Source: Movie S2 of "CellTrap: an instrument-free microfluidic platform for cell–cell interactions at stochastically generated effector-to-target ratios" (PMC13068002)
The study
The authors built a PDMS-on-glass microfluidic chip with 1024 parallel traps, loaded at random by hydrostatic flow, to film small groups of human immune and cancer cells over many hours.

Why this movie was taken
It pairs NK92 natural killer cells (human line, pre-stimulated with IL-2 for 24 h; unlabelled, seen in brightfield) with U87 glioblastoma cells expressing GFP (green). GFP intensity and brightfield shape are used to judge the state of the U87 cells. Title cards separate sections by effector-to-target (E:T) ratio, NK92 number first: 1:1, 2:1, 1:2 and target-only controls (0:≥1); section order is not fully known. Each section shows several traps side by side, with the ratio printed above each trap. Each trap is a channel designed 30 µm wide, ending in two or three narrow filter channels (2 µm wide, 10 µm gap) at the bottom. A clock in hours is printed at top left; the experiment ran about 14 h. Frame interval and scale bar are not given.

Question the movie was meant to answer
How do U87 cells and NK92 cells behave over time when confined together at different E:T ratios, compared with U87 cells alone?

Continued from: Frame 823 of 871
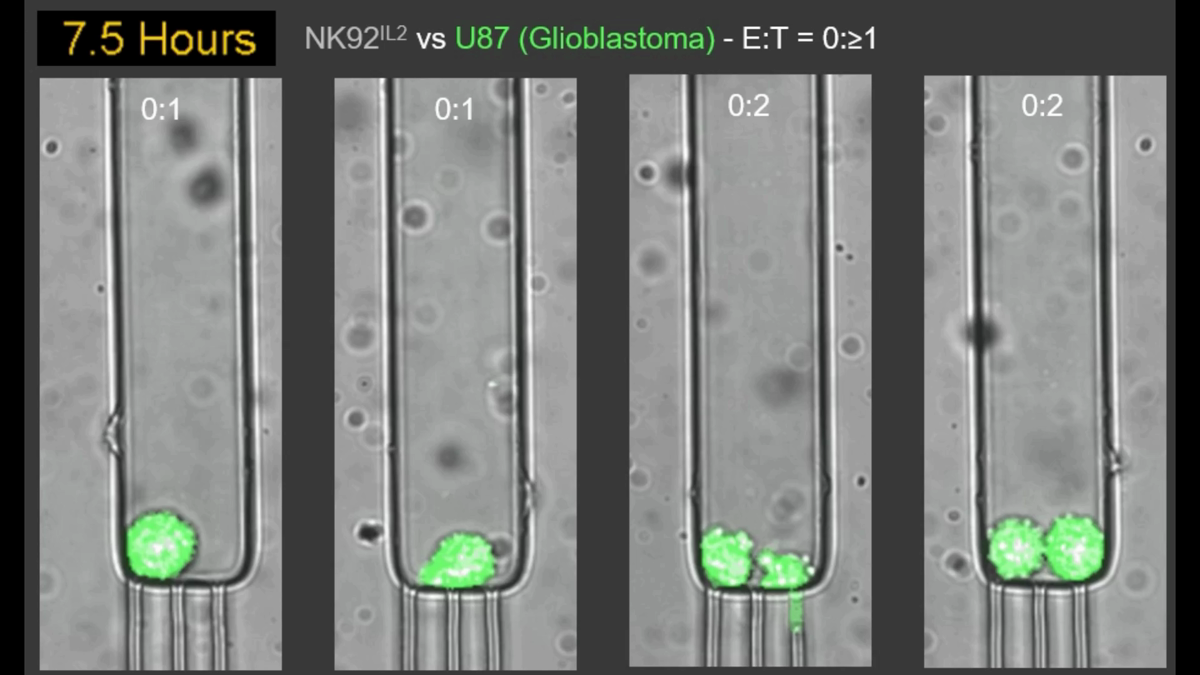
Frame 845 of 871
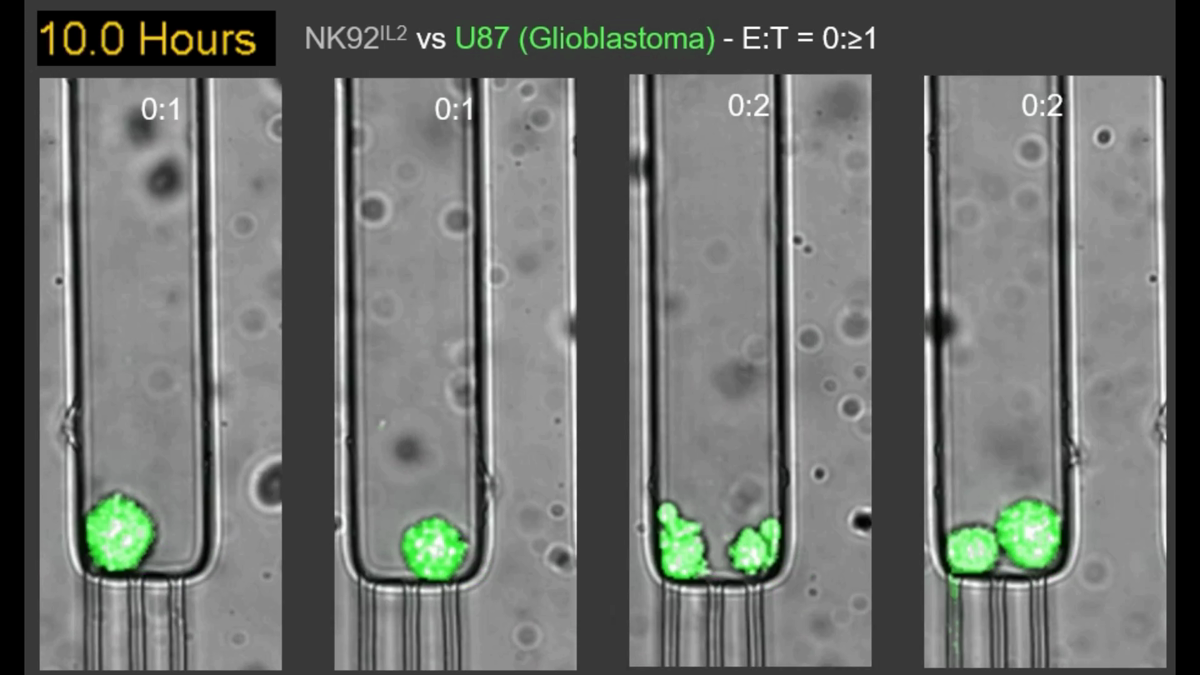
The U87 cells without killers keep their integrity through 10 h: all six retain strong GFP, with no ballooning, whereas by this time six of the ten principal targets at 1:1 and 2:1 had failed, and so had four of nine in the 1:2 and 3:1 traps. Confinement, light and crowding alone therefore look insufficient to explain those deaths, which strengthens the case for NK92 killing, though 12.5 h still matters.

The survivors remain mechanically active. The first pair moves apart, and the cell I judged most at risk withdraws its filter process without losing its GFP. Both cells now push rounded lobes up opposite walls, probably through cortical contraction and wall contact. In the second pair, the smaller cell shrinks somewhat and sends a faint, beaded process into a filter, perhaps shifting some cytoplasm there by protrusion or flow.

The second single cell rounds up again, so the tapered edge I read as early spreading was not lasting adhesion. Survival here does not require flattening; these cells are viable-looking but still poorly spread.

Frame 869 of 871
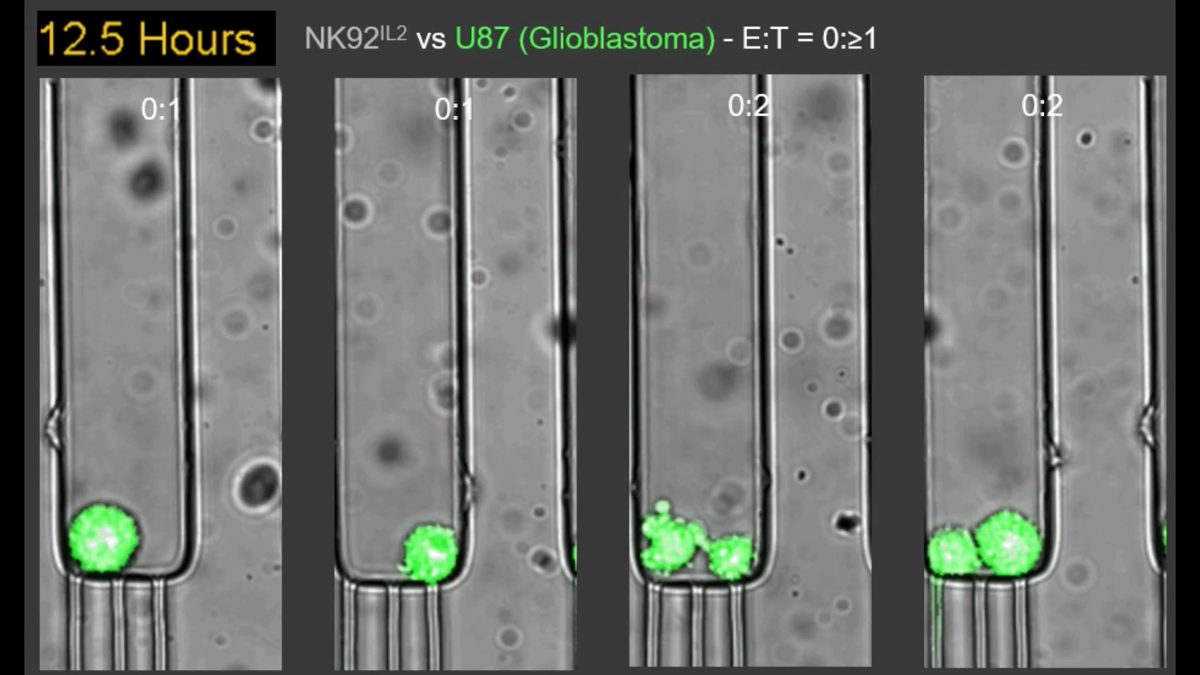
The U87 cells alone survive the whole window in which most of their NK92-exposed counterparts died: all six keep strong GFP at 12.5 h without ballooning or debris, whereas all ten principal targets at 1:1 and 2:1, and five of nine in the 1:2 and 3:1 traps, had failed. Confinement, light and a U87 neighbour therefore do not explain those deaths, making NK92 attack the best explanation. Granules, death ligands and secreted factors remain unseparated, and retained GFP cannot exclude early apoptosis.

The controls still remodel. In the first pair, one cell shifts off the wall, blebs and extends a knobbly projection to its neighbour, which withdraws its wall lobe and rounds up. One small bleb is paler, probably thin or GFP-poor, but the cell body stays bright. The second single cell moves into the corner, and the second pair's smaller cell keeps a GFP-filled filter process, now more continuous.

One NK92 cell thus appears sufficient to kill one target, with no clear gain from two or three at 2.5 h resolution. Where one killer faced two targets, at most one died, so serial killing was not seen.

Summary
NK92 killers were confined against U87 targets, so little search was needed, and retained GFP reported largely sealed U87 membranes. At 1:1, all five principal U87 targets reshaped but stayed bright through 7.5 h. Four then failed by 10 h and the last by 12.5 h, the clearest examples through GFP-filled balloons that faded and left granular remnants. At 2:1, one target ballooned by 7.5 h, a second had failed by 10 h, and all five beside killers were gone by 12.5 h. At 1:2, one of four U87 cells collapsed by 10 h and three stayed bright. In the 3:1 traps, two of which held two GFP-filled bodies, four of five bodies failed, three by 10 h and one by 12.5 h. Six U87 cells without killers blebbed, extended processes and shifted position, yet kept GFP without ballooning through 12.5 h.

The likely sequence is NK92 recognition, damage delivered slowly or cumulatively, loss of U87 volume control, then rupture. From other work, perforin and granzymes or death ligands could drive it, with granules dominating for the related NK92-MI line (PMC5216932), but no synapse, granule release or caspase signal was visible. Such delay has a precedent: NK-92MI cells in small PDMS wells first lysed breast cancer cells after about 8 h (PMC5562680). Surface blebbing alone proved a poor sign of attack, because controls blebbed too. Some killers also became granular or broke up.

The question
The movie answers most of this. U87 cells beside NK92 cells kept GFP for hours, then mostly failed between 7.5 and 12.5 h (1:1: frames 79, 179, 217; 2:1: frames 301, 375, 421, 447; 1:2 and 3:1: frames 525–649). U87 cells alone survived the same period (frames 725–869), so NK92 attack is the best explanation. One killer appears sufficient for one target. Two or three gave no clear speed advantage; by the printed clock, four of five 2:1 targets were still bright at 7.5 h. Few traps per ratio, 2.5 h steps, extra U87 cells in some traps and one distant NK92 cell make that comparison weak. At 1:2, no killer was seen to kill both targets, but only two traps were shown. The fifth 1:1 trap has no true 12.5 h image. The displayed traps may be selected, and the death pathway remains unknown.

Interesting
1. Dying U87 cells inflate into GFP-filled balloons hours after contact. This could be secondary necrosis or gasdermin-E pore formation after granzyme or caspase activity (PMC7794676). The authors' companion movie shows similar balloons when blood mononuclear cells attack U87, so the form is not special to NK92. I am confident of the swelling, not the route. Test with a caspase reporter, a membrane-impermeant DNA dye, perforin inhibition and gasdermin-E knockout, imaged every few minutes.

2. Some U87 cells survive close to a kill. In one 1:2 and one 3:1 trap, a bright U87 cell outlasts its dying neighbour, and an extra U87 cell in the fourth 2:1 trap crawls about 20 µm toward the dead target. Killing may need direct, sustained engagement, and killers may tire before a second target. Attraction to the corpse is only a guess, because U87 cells alone in the companion movie also crawl along walls as spindles. Test with NK92-conditioned medium, separated co-culture, a killer viability dye and tracking beside artificially lysed cells.

3. U87 cells alone bleb reversibly, enter filters and remain poorly spread here, although those in the companion movie's control traps did spread. High contractility with weak adhesion in this preparation could explain it, and might alter killing. The behaviour is clear; the cause is probable. Test with myosin or ROCK inhibitors, laminin coating, and beads to measure residual flow.

